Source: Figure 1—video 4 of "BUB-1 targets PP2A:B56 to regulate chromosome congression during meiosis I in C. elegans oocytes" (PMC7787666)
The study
The authors film live fertilised oocytes dissected from C. elegans and test what PP2A, a phosphatase made of three subunits, does in the first meiotic division, in which six pairs of homologous chromosomes are handled by a spindle without centrosomes.

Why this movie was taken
It compares CLS-2, the worm orthologue of the microtubule regulator CLASP, in wild type (top row) and in let-92(RNAi) (bottom row), where the only PP2A catalytic subunit is depleted. Columns: CLS-2::GFP (grey, despeckled), mCherry::histone marking chromosomes (grey), and merge (GFP green, histone magenta). Spinning-disk confocal, maximum-intensity projections, registered over time; intensity scaling is the same in both rows. The clock gives seconds relative to metaphase I (time 0, the frame before chromosome separation is detected). Each row has its own clock: wild type starts at -120 s and ends at 400 s; let-92(RNAi) starts at -460 s and ends at 500 s. Scale bar 10 µm.

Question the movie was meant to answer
Where is CLS-2, and how much of it is there, during meiosis I with and without LET-92?

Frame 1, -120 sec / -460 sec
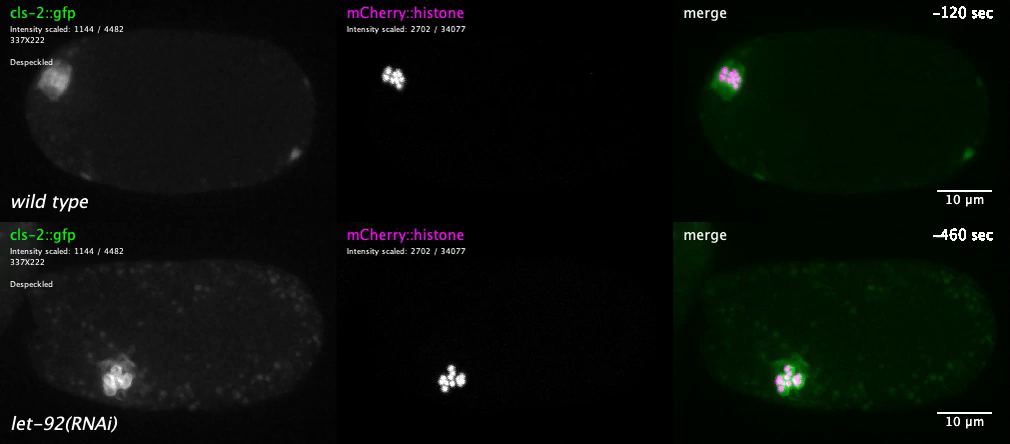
The fertilised oocyte is building the spindle that will separate the homologues of its six bivalents and send one set into a polar body. With no centrosomes, microtubules form around the chromosomes and are sorted into poles. Other work shows that C. elegans meiotic kinetochores cup each half of a bivalent, and that CLS-2, which stabilises microtubules, is brought there by BUB-1 and HCP-1/2 (PMC10005782), then shifts at anaphase to the central spindle between the separating chromosomes. PP2A could govern this by removing phosphates from spindle and kinetochore proteins. Depleting its catalytic subunit, LET-92, tests whether CLS-2 still reaches these sites and in what amount.

Both oocytes are still before metaphase I, with histone-marked chromosomes in a single cluster near the cortex. The wild-type oocyte, 120 s before metaphase, has concentrated CLS-2 over the chromosomes and in a diffuse zone around them, probably the spindle. The let-92(RNAi) oocyte, at -460 s, also loads CLS-2, which outlines the chromosomes in curved shells, consistent with kinetochore cups, and extends into a surrounding meshwork. So recruitment does not obviously fail after depletion, though some LET-92 may remain. This oocyte also carries about 50 scattered CLS-2::GFP puncta, most near the cortex. These are probably young linear elements, cytoplasmic assemblies of outer kinetochore proteins that begin as puncta in normal oocytes (PMC13245919), so they need not be a defect. The different clock times preclude a stage-matched comparison of amounts.

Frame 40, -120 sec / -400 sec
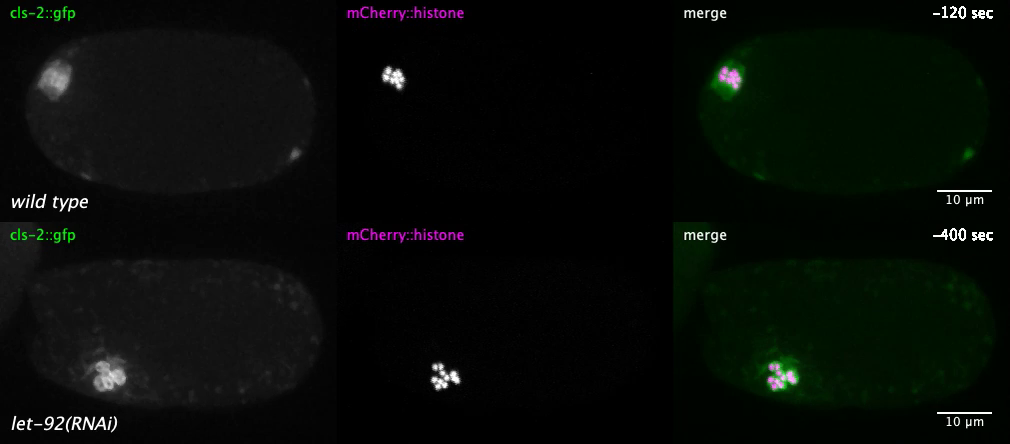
The PP2A-depleted oocyte is in prometaphase, keeping CLS-2 on its chromosomes while the surrounding spindle is still unorganised. From -460 to -400 s, CLS-2 continues to wrap individual bivalents in bright shells with dimmer centres, as expected of cup-shaped kinetochores. The shells persist as the bivalents shift relative to one another, so CLS-2 moves with the chromosomes and its retention there does not obviously need normal LET-92 levels. Wispy CLS-2 strands reach from the cluster into nearby cytoplasm, probably along microtubules or as linear elements, but no clear poles or aligned plate have formed; this early, that need not be a defect.

Over the same minute, the scattered CLS-2 puncta drop from about 50 to 20, and short, thin threads appear near the cortex. CLS-2 around the chromosomes falls by only about 5%, so bleaching cannot explain the loss. In normal oocytes such puncta assemble into elongated linear elements (PMC13245919), and the same conversion is probably under way here, although no single punctum can be followed into a thread. Wild type is still held at -120 s, so its stillness is not arrest.

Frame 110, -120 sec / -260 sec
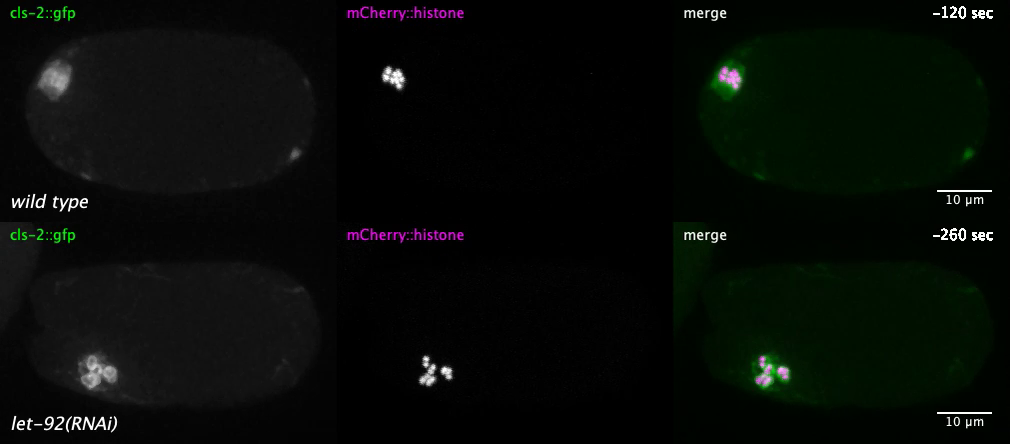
The PP2A-depleted oocyte does not gather its bivalents into a plate over these 140 s, even though they keep their CLS-2. From about -340 s the compact cluster opens: one group stays apart on the side facing the cell interior, and the rest form an uneven, branched row. CLS-2 still follows each bivalent as a distinct shell, if somewhat dimmer, so kinetochore loading probably persists while the forces that align chromosomes are weak or unbalanced. The loose strands around the cluster shrink to a faint halo without resolving into two poles. Tubulin is not labelled here, but another let-92(RNAi) oocyte of this study shows a loose microtubule network around its chromosomes before metaphase, so the microtubules are probably present but unsorted.

The scattered puncta have almost gone, leaving fewer than ten elongated CLS-2 streaks at several places along the cortex. In other work, CLS-2 and its kinetochore partners form linear elements there (PMC7571700), and the loss of puncta as streaks appear fits growth of one from the other. Wild type is still held at -120 s.

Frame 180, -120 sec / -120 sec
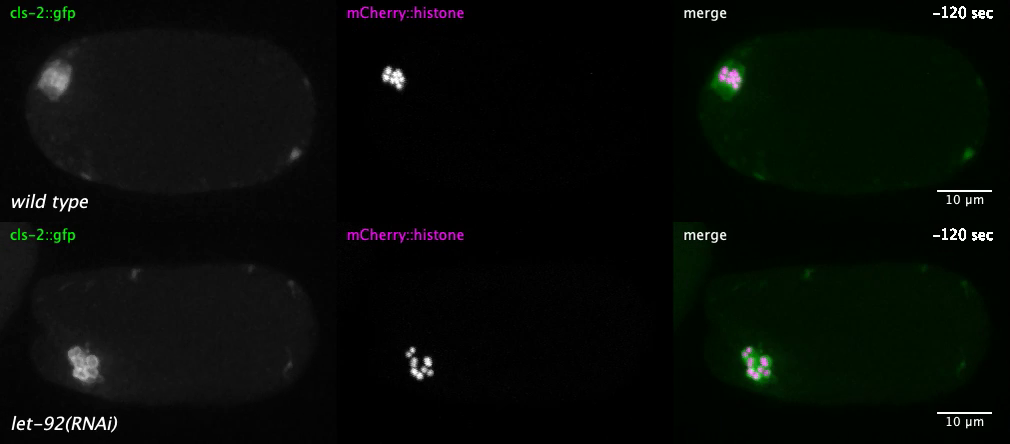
With both clocks now at -120 s, the oocytes can be compared: LET-92 depletion leaves CLS-2 on the chromosomes but disrupts how it and the bivalents are organised into a spindle. Wild type holds its bivalents in a tight group inside a broad CLS-2 zone, probably the spindle. The depleted oocyte instead confines most CLS-2 to separate, ring-like shells of roughly similar brightness, with only a faint halo and a few short strands. Its total CLS-2 around the chromosomes is no lower than in wild type, and about 15% higher in this pair. This fits intact kinetochore recruitment with a poorly organised spindle. In other let-92(RNAi) oocytes of this study, tubulin forms a round mass and the pole marker ASPM-1 many small foci at this stage, where wild type has two poles, so microtubules are probably present but not bipolar.

The depleted bivalents still move. The outlying group drifts back toward the rest, one bivalent swings out again by -160 s, and by -120 s it has rejoined a loose, uneven cluster. Forces therefore act on them, but without producing a plate.

Meanwhile the thin cortical CLS-2 streaks give way to a few brighter, more compact patches. Wild type has similar cortical foci, so these probably reflect normal condensation of linear elements rather than the depletion.

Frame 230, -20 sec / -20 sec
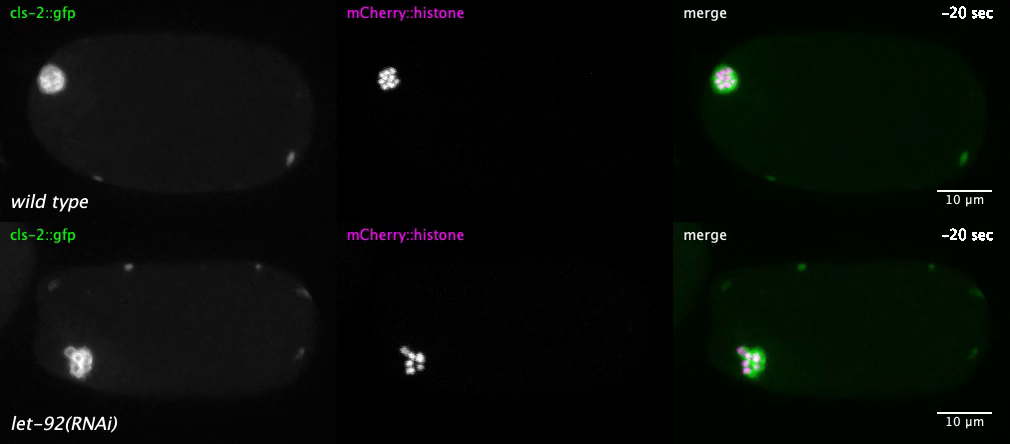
Both oocytes draw CLS-2 inward and concentrate it around their chromosomes as anaphase nears, but only wild type ends up with ordered bivalents. From -120 to -20 s, its diffuse CLS-2 zone shrinks by about a quarter in area into a bright, round body, while its total signal rises slightly, with the bivalents in a compact rosette. At least nine lobes can be made out, more than six bivalents would give if each were seen end-on. So the halves of some bivalents are probably visible, and the metaphase plate is viewed from an oblique angle in a spindle that is shortening; in other work, C. elegans meiotic spindles shorten and rotate before anaphase.

The LET-92-depleted oocyte also brightens its CLS-2 shells, which crowd together as the remaining strands retract. Its bivalents pull closer too, but keep an irregular, branched arrangement with an arm still protruding at -20 s. CLS-2 enrichment and inward forces thus persist without an organised spindle, although projection hides the axis of each array.

In both oocytes, the cortical CLS-2 patches condense into compact foci. This shared timing suggests that a cell-wide, cell-cycle-linked change still proceeds after depletion.

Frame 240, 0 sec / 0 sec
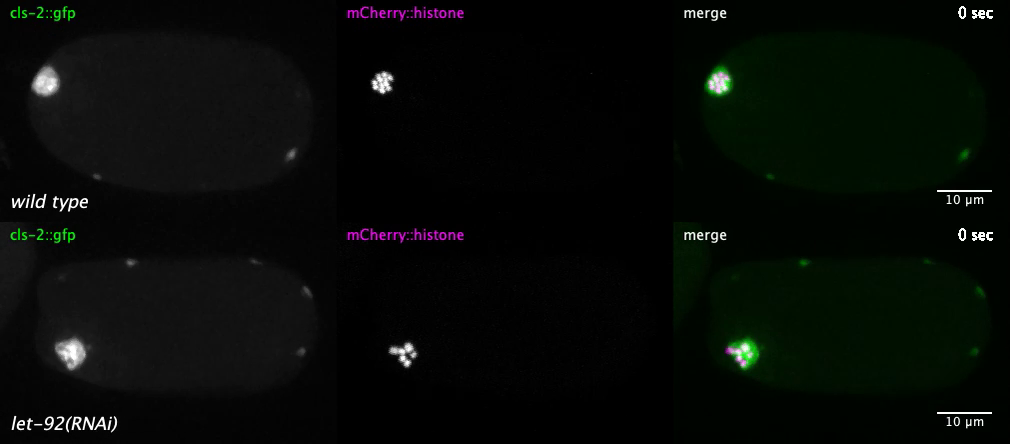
Both oocytes stand at the threshold of anaphase: neither has visibly separated its homologues at 0 s, as the clock definition requires. Wild type keeps its bivalents in a compact rosette as the whole assembly shifts about 1 µm, mostly along the nearby cortex and only slightly closer to it. Its CLS-2 changes from a round body to a slightly tapered one while staying strong around the chromosomes, so any anaphase relocation to a central spindle is not yet evident. The shift and new outline probably reflect spindle movement or rotation at the cortex.

The LET-92-depleted oocyte also moves its cluster toward the neighbouring end of the cell, turning it so that the protruding bivalent now leads. Its CLS-2 shells merge into a more continuous mass with little change in total signal, so crowding explains the merger better than added protein. The leading bivalent carries less CLS-2 than the rest, though movement between channel exposures could exaggerate this. The oocyte thus reaches the clock's onset of separation without a regular plate, while CLS-2 remains abundant.

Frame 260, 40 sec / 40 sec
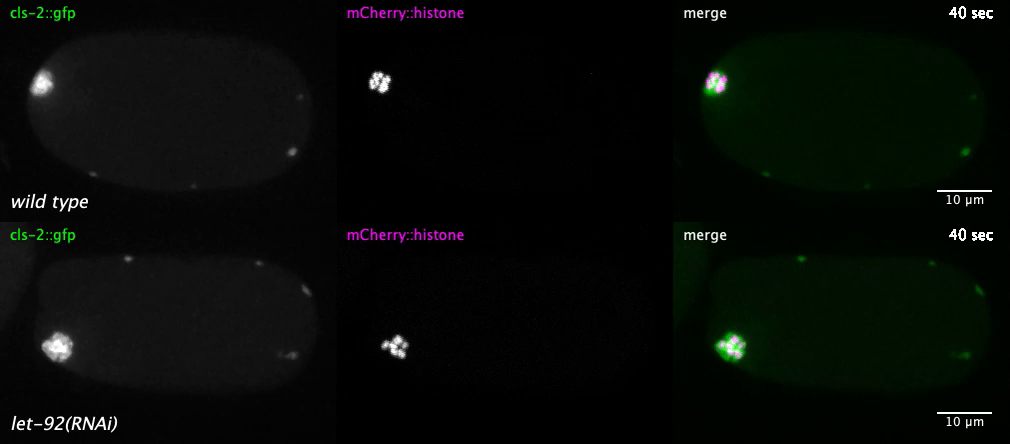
Wild type has begun anaphase, and its CLS-2 begins to leave the even coat it formed around the chromosomes. By 40 s a gap divides the rosette into two sets whose centres are just under 2 µm apart, lying side by side close to the cortex. The homologues are therefore starting to part. Between 20 and 40 s the CLS-2 body becomes smaller and uneven, its total signal drops by about 15%, and the outer chromosomes now extend beyond its brightest part. CLS-2 is probably starting to leave kinetochores, but it still overlaps both sets and no separate central-spindle body can be distinguished.

The LET-92-depleted oocyte carries its cluster nearly 2 µm further toward the cell end, much of it along the surface, so that the cluster finishes only about 0.5 µm nearer the closest cortex. Its chromosomes do not part. Its protruding bivalent is drawn in and again enclosed by CLS-2, suggesting its poor coverage at 0 s was partly a movement offset between channels. By 40 s CLS-2 forms a rounder, lobed mass, brightest at its centre, around still irregular chromosomes, and its total has not fallen. Cortical foci persist in both oocytes.

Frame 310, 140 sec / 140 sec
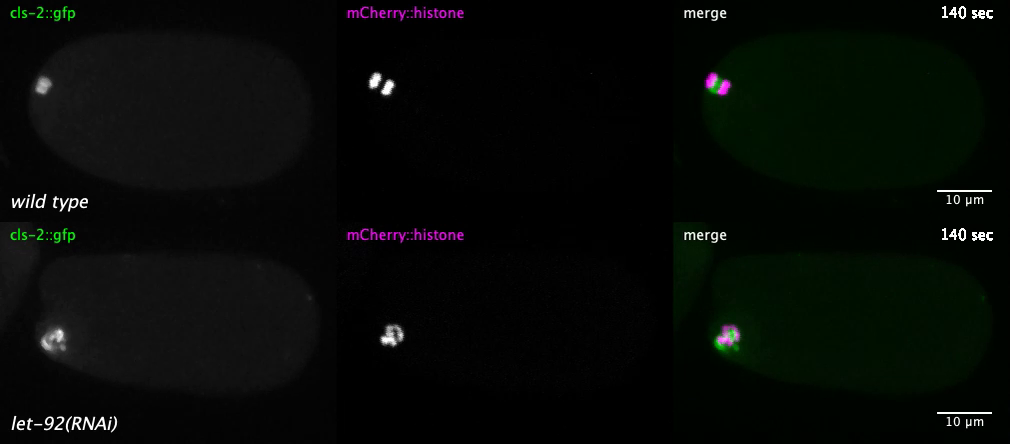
Wild type separates its homologues and moves CLS-2 into the space between them; the LET-92-depleted oocyte does neither cleanly. In wild type, the two chromosome sets draw out into parallel plates and lie about 2.6 µm apart by 140 s, one toward the cortex, as polar body extrusion requires. CLS-2 leaves their outer faces and from about 80 s peaks between them as a small, dimmer body, the expected central spindle, where CLASP probably stabilises the microtubules that push the sets apart. Most CLS-2 is lost rather than moved: by 140 s only about a third of the 40 s signal remains.

The depleted oocyte also loses CLS-2 from its chromosome mass, but mainly after 80 s, and over half of the 40 s signal is left at 140 s. The protein breaks into bright patches among and beside the chromosomes, which stay in one irregular, ring-like cluster. Release thus proceeds late and without an ordered midzone to collect the protein.

Wild-type cortical foci fade from 60 s and are gone by 100 s, while the depleted ones are still clear at 120 s and nearly disappear by 140 s, suggesting that anaphase-linked disassembly is delayed, not blocked. The delay depends on how well time 0 matches in an oocyte that hardly separates its chromosomes.

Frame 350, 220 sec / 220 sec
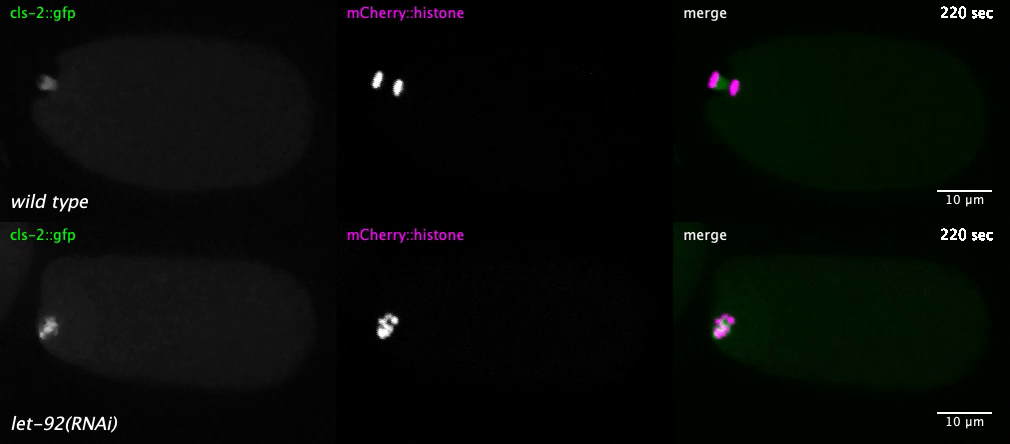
Wild type is driving its homologues apart and beginning to shape the polar body, while its central-spindle CLS-2 declines. The two sets stay parallel and move from about 2.6 µm to about 4 µm apart. CLS-2 stays between them but loses nearly two thirds of its signal, changing from a compact round body to a fainter, wedge-shaped one by 220 s, probably as midzone microtubules lengthen and lose CLASP. From about 180 s the cell surface dips in around the spindle, leaving the outer set beyond the main cytoplasmic edge, consistent with cortical ingression for extrusion.

The LET-92-depleted oocyte still does not divide its chromosomes into two sets. Its ring-like cluster closes into an irregular, lobed mass, mainly after 180 s, and moves about 2 µm along the cortex. The CLS-2 patches beside it fade to about half their earlier signal, leaving small, uneven remnants that still hold about three times the CLS-2 of the wild-type midzone. CLS-2 loss thus continues without productive separation, and the nearby shallow cortical dip flattens rather than deepening, so no extrusion is evident.

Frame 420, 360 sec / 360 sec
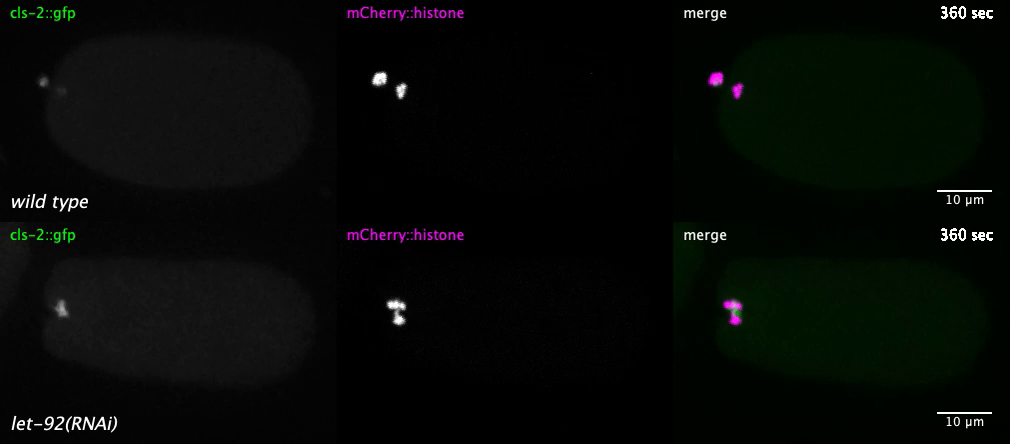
The wild-type oocyte is finishing homologue segregation and dismantling its central spindle. The sets separate only slightly further, to about 4.5 µm, so most chromosome movement is over. Midzone CLS-2 fades and withdraws toward the outer set. By 360 s it is a small spot there, with a fainter trace at the inner set, suggesting midzone breakdown and perhaps chromosome rebinding. The cell edge rounds up and leaves the outer set outside, consistent with polar body formation, though membrane is unlabelled.

The LET-92-depleted oocyte instead attempts a late, uneven separation. CLS-2 remnants gather into one compact body by about 280 s. From about 300 s the chromosomes open into two unequal groups, about 3 µm apart by 360 s and still bridged, with CLS-2 between them, so a small, disordered midzone probably forms. Its axis lies along the cortex, so neither group is positioned for extrusion.

The depleted cell nevertheless tries to ingress. From 280 to 320 s its surface beside the cluster bulges and then folds in around a small bleb that contains no chromosomes, and by 360 s a shallow notch remains. The cortex thus still responds near the spindle, probably through actomyosin contraction, but the chromosomes stay inside, about 2 µm from the nearest edge.

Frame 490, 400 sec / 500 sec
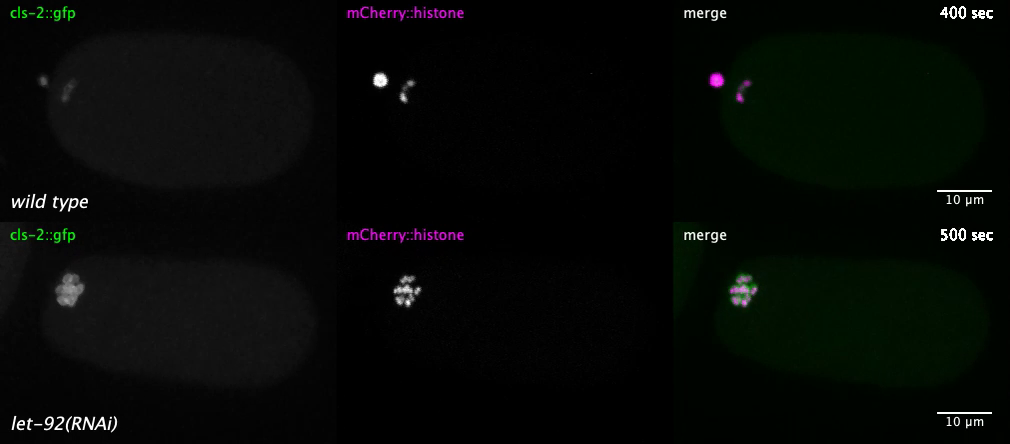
Both oocytes are putting CLS-2 back on chromosomes, probably as they prepare for meiosis II, but only wild type has first disposed of half its chromosomes. By 400 s its outer set has compacted into a smooth ball outside the cell, while the retained set opens into a thin, lobed arc that regains faint CLS-2 as new kinetochores presumably assemble. Wild type is held there afterwards.

The LET-92-depleted oocyte reverses its late separation. The two bridged groups persist until 400 s, then draw together by 420–440 s around a compact CLS-2 focus, and the notch in the cell surface smooths out. A faint CLS-2 halo on the chromosomes grows from 420–440 s, and by 500 s CLS-2 surrounds separate chromosomes in shells holding about half the amount present before anaphase, so reloading remains possible after depletion. About ten chromosome lobes are distinguishable. Its intact bivalents gave a similar number early in the movie, because each can show two halves, so the count cannot tell whether homologues came apart. No chromosomes were extruded. At 400 s this oocyte already has over twice the CLS-2 of wild type, partly because its midzone body persists and it keeps all its chromosomes.

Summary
The wild-type oocyte uses an acentrosomal spindle to separate homologues and discard one set, while CLS-2 leaves the chromosomes and a remnant holds the space between the sets, where it probably stabilises midzone microtubules. It gathers its bivalents into a compact rosette by -20 s, shows two sets by 40 s and parts them to about 4 µm by 220 s. The cell surface dips in from about 180 s and midzone CLS-2 fades. By 400 s one set lies outside the cell, and the retained chromosomes carry faint CLS-2 again.

The LET-92-depleted oocyte loads CLS-2 in shells around its bivalents from -460 s but never forms an ordered plate. After 0 s CLS-2 leaves the chromosomes, mainly after 80 s, into irregular patches that gather into one body by about 280 s. Two bridged groups open along the cortex from about 300 s and rejoin by 420–440 s, while the surface beside them pushes out and loses a chromosome-free bleb. By 500 s CLS-2 shells surround the chromosomes again, all still inside the cell.

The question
The movie answers where CLS-2 is fairly clearly, and how much for one pair of oocytes. Without normal LET-92, CLS-2 still reaches the chromosomes, and under equal scaling its total around them is not reduced: about 15% above wild type at -120 s and 10% or so at 0 s, though some depleted pixels saturate. What differs is organisation and removal. At -120 s wild type has a broad spindle-like zone, whereas the depleted oocyte has separate shells with little around them. Wild type loses half of its peak CLS-2 by about 75 s, the depleted oocyte by about 150 s. At 140–220 s wild type has CLS-2 between two sets; the depleted oocyte has disordered patches beside one mass, with two to three times as much signal. Thus LET-92 seems dispensable for recruiting CLS-2 but needed, perhaps indirectly, for its ordered placement and timely loss. In companion movies, let-92(RNAi) oocytes form a round microtubule mass with many ASPM-1 foci instead of two poles, so misplacement may follow from the failed spindle. One oocyte per condition, projection, possible residual LET-92 and a time 0 that is hard to define without clear separation limit the conclusion.

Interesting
1. The depleted oocyte reloads CLS-2 by 500 s without having extruded any chromosomes. The CLS-2 cycle may follow the cell-cycle clock rather than successful segregation. Moderately sure; filming cyclin B and BUB-1 alongside CLS-2, in more oocytes, would test it.

2. The two chromosome groups of the depleted oocyte open late, stay bridged and rejoin, while the cortex forms an empty bleb and relaxes. A weak, misplaced midzone may push only briefly, against homologues that may still be joined. The rejoining and the bleb are clear, the cause a guess; the number of chromosome lobes at 500 s does not show whether homologues separated. Labelled tubulin, cohesin and AIR-2 (Aurora B) would separate weak pushing from unresolved cohesion.

3. In the depleted oocyte, scattered CLS-2 puncta give way to cortical streaks and then compact foci, matching the linear elements of normal oocytes, which persist until mid-anaphase (PMC13245919). So PP2A depletion does not prevent their assembly. The foci are gone by 100 s in wild type but only nearly gone by 140 s after depletion. PP2A may help dismantle them, perhaps by dephosphorylating kinetochore-type proteins. The delay rests on one pair and on the clock alignment, so confidence is low. Timing BUB-1 and HCP-1 foci in many oocytes, with and without LET-92, would test it.

